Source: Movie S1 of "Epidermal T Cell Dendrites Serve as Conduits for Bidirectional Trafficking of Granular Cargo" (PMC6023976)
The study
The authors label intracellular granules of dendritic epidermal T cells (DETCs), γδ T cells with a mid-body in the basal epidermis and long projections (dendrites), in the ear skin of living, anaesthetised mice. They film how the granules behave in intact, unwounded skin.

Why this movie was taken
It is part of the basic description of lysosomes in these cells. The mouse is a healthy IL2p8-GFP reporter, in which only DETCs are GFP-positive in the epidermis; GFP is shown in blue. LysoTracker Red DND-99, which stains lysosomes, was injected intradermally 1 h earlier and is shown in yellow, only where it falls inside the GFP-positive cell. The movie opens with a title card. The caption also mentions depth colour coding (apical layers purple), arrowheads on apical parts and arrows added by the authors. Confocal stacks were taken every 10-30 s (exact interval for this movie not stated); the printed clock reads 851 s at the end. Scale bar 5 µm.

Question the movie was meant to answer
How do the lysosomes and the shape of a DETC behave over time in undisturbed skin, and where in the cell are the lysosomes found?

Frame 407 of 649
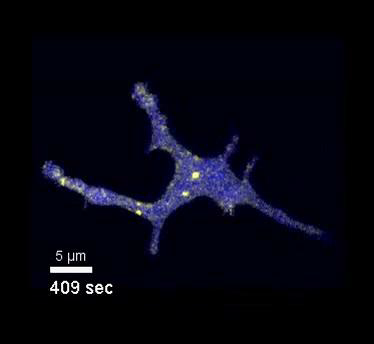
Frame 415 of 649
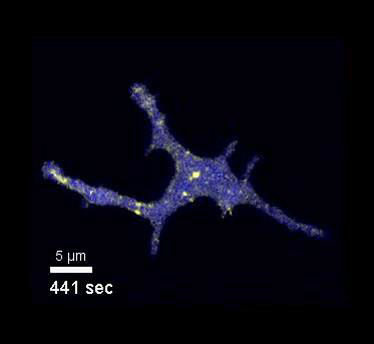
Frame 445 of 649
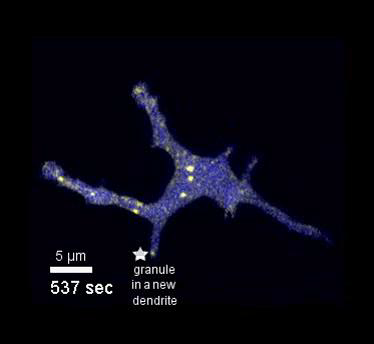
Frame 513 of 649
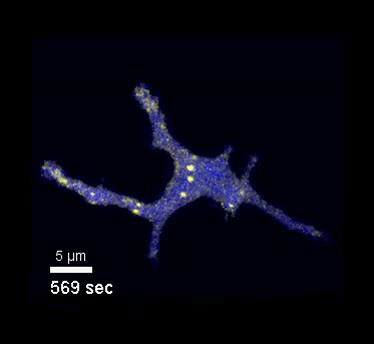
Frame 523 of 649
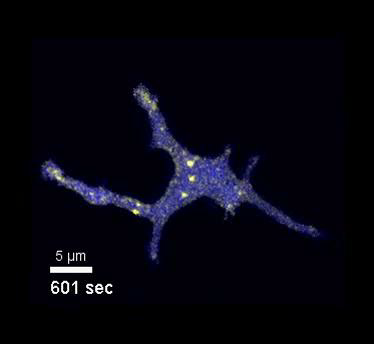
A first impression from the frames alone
The mid-body cluster leaves its site, splits, and one daughter returns to the original position. Seen: the bright LysoTracker cluster stays at one spot from 0 to about 409 s, becomes lobed at 435-486 s, and by 537 s both bodies lie away from that spot. One then moves toward the upper apical dendrite. The other moves roughly 1 µm back and ends (793-851 s) at about the place the cluster first occupied. Their gap levels off near 2 µm while the line joining them turns by tens of degrees. The notes treat this as tethered shuffling and miss the return. Established: lymphocyte lysosomes often gather near the microtubule-organising centre. Inference: a fixed attractor may remain at the original site, so the split would be departure of one body and recapture of the other. Alternatives are rotation of the nucleus or movement of the organising centre.

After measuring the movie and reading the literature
Lysosome pair separates; smaller one drifts back
In one skin T cell filmed in a living mouse, a bright lysosome spot came apart into two and the smaller one, never more than about 0.9 micrometres away, drifted back over the old spot near the end; this is a single event and its cause is untested.

What cannot be tested comes first. The movie shows lysosomes in projection, without their depth, and without a marker for the centrosome, Golgi or nucleus. The cause of the return is therefore open. The event itself was counted once: one of two bodies, in one cell.

What is seen is solid. For seven minutes the bright spot stays typically 0.1 µm from its mean position, and its displacement does not grow with time. From about 430 s a smaller body shows beside it while the larger one still occupies the site. The larger departs toward the upper dendrite between about 490 and 525 s. For roughly two minutes neither is on the site. The smaller then moves back in two stretches, crosses the site near 790 s and ends 0.29 µm beyond it. Brightness at the site, measured without fitting, falls to background and then rises again. The outline shifts by at most 0.07 µm.

The first description goes too far in two places. The smaller body was never seen to leave the site; it is first resolved about 0.75 µm off and stays within 0.86 µm. And 'split' may mean that two overlapping neighbours moved apart.

Is an anchor needed? Some evidence leans that way: the tight initial hold, and random walks that finish near the site in only 3-6% of runs, whether free or confined to the cell outline. Confinement, which I expected to weaken that figure, did not. But it is one event selected afterwards. Against an anchor, the smaller body waited about 200 s nearby without being drawn in, overshot, and was followed for only a minute; its mobility resembles that of the body that escaped. Rigid rotation is disfavoured because three mid-body granules spread apart.

In Movie S2, the only comparable recording, one granule leaves a mid-body group and does not come back: it stays at least 1.6 µm away to the end. So separation is seen in both movies and return in one. An automated return rate for S2 failed its shuffled control and is set aside.

The authors already report lysosomes fusing, splitting and moving apparently at random over short distances, and Figure 3 plots these tracks. Figures 2 and 5 add co-localisation and pooled speeds only. Unstimulated NK cells show the same mix of immobile, caged and directed granules, and ER contacts can hold endolysosomes without a centrosome. What remains new is a small remark about one lysosome's end point, best read as ordinary motion.

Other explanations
1. Fixed attractor (centrosome, Golgi or ER contact) recaptures B: about 22%. For: cluster held within 0.10 µm (median) for about 400 s; B ended on the site; random-walk chance of 3-6%. Against: B stayed 0.6-0.9 µm away for about 200 s, overshot, and was watched only about 60 s after arrival; A escaped; no return in S2. Untested: no marker.
2. Rotation of nucleus or perinuclear region: about 5%. Against: three mid-body granules are not a rigid set; A-B grows 1.02 to 1.86 µm, B-C 1.87 to 3.13, A-C 2.75 to 4.00; AB turns +34°, BC -5°, AC +8°.
3. Organising centre moved with A: about 5%; untestable here.
4. Drift or registration error: under 2%; outline shift at most 0.07 µm.
Projection illusion (B returns in x,y but at another depth) is not excluded and can coexist with any of these; the only depth picture is a static GFP view.

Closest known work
Nearest: PMC6023976 (source, opened): same cell; splitting and random short-range motion reported, tracks plotted. Left as new: only the remark that one body ends on the vacated site.
PMC2943471 (passages opened): lytic granules in unstimulated NK cells tracked in 3D as immobile, random, directed, caged or complex; same kind of motion; no return to a vacated site in the passages read.
PMC8316374 (passages opened): SNX19 tethers endolysosomes to ER, lowering motility; a possible non-centrosomal holder; U-2 OS cells.
Abstracts or openings only: PMC10662051, PMC12937800, PMC9452499 (reversals, pauses, bidirectional transport); PMC8186482 (tethering, kiss-and-run); PMC11844255 (Golgi tethers granules in activated NK cells).

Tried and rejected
Confinement as an explanation for the return: tested and not supported (3-6% confined, 4-6% free). Automatic S2 base rate: first run misread the scale bar; corrected run gave 24 of 32 returns against 15 of 28 with shuffled frames, and 2 of 5 against 3 of 3 at a higher threshold, so it is unusable; one granule was followed individually instead and checked by eye. Left-dendrite granule as a fixed landmark: the tracker stuck in a check and the granule wandered and jumped in a check, so only the cell outline is used for drift. Flux conservation (12.2k against 9.5k+6.7k) unused because the display is saturated and projected. Two-body fits before separation are unstable. A check failed on a script error.

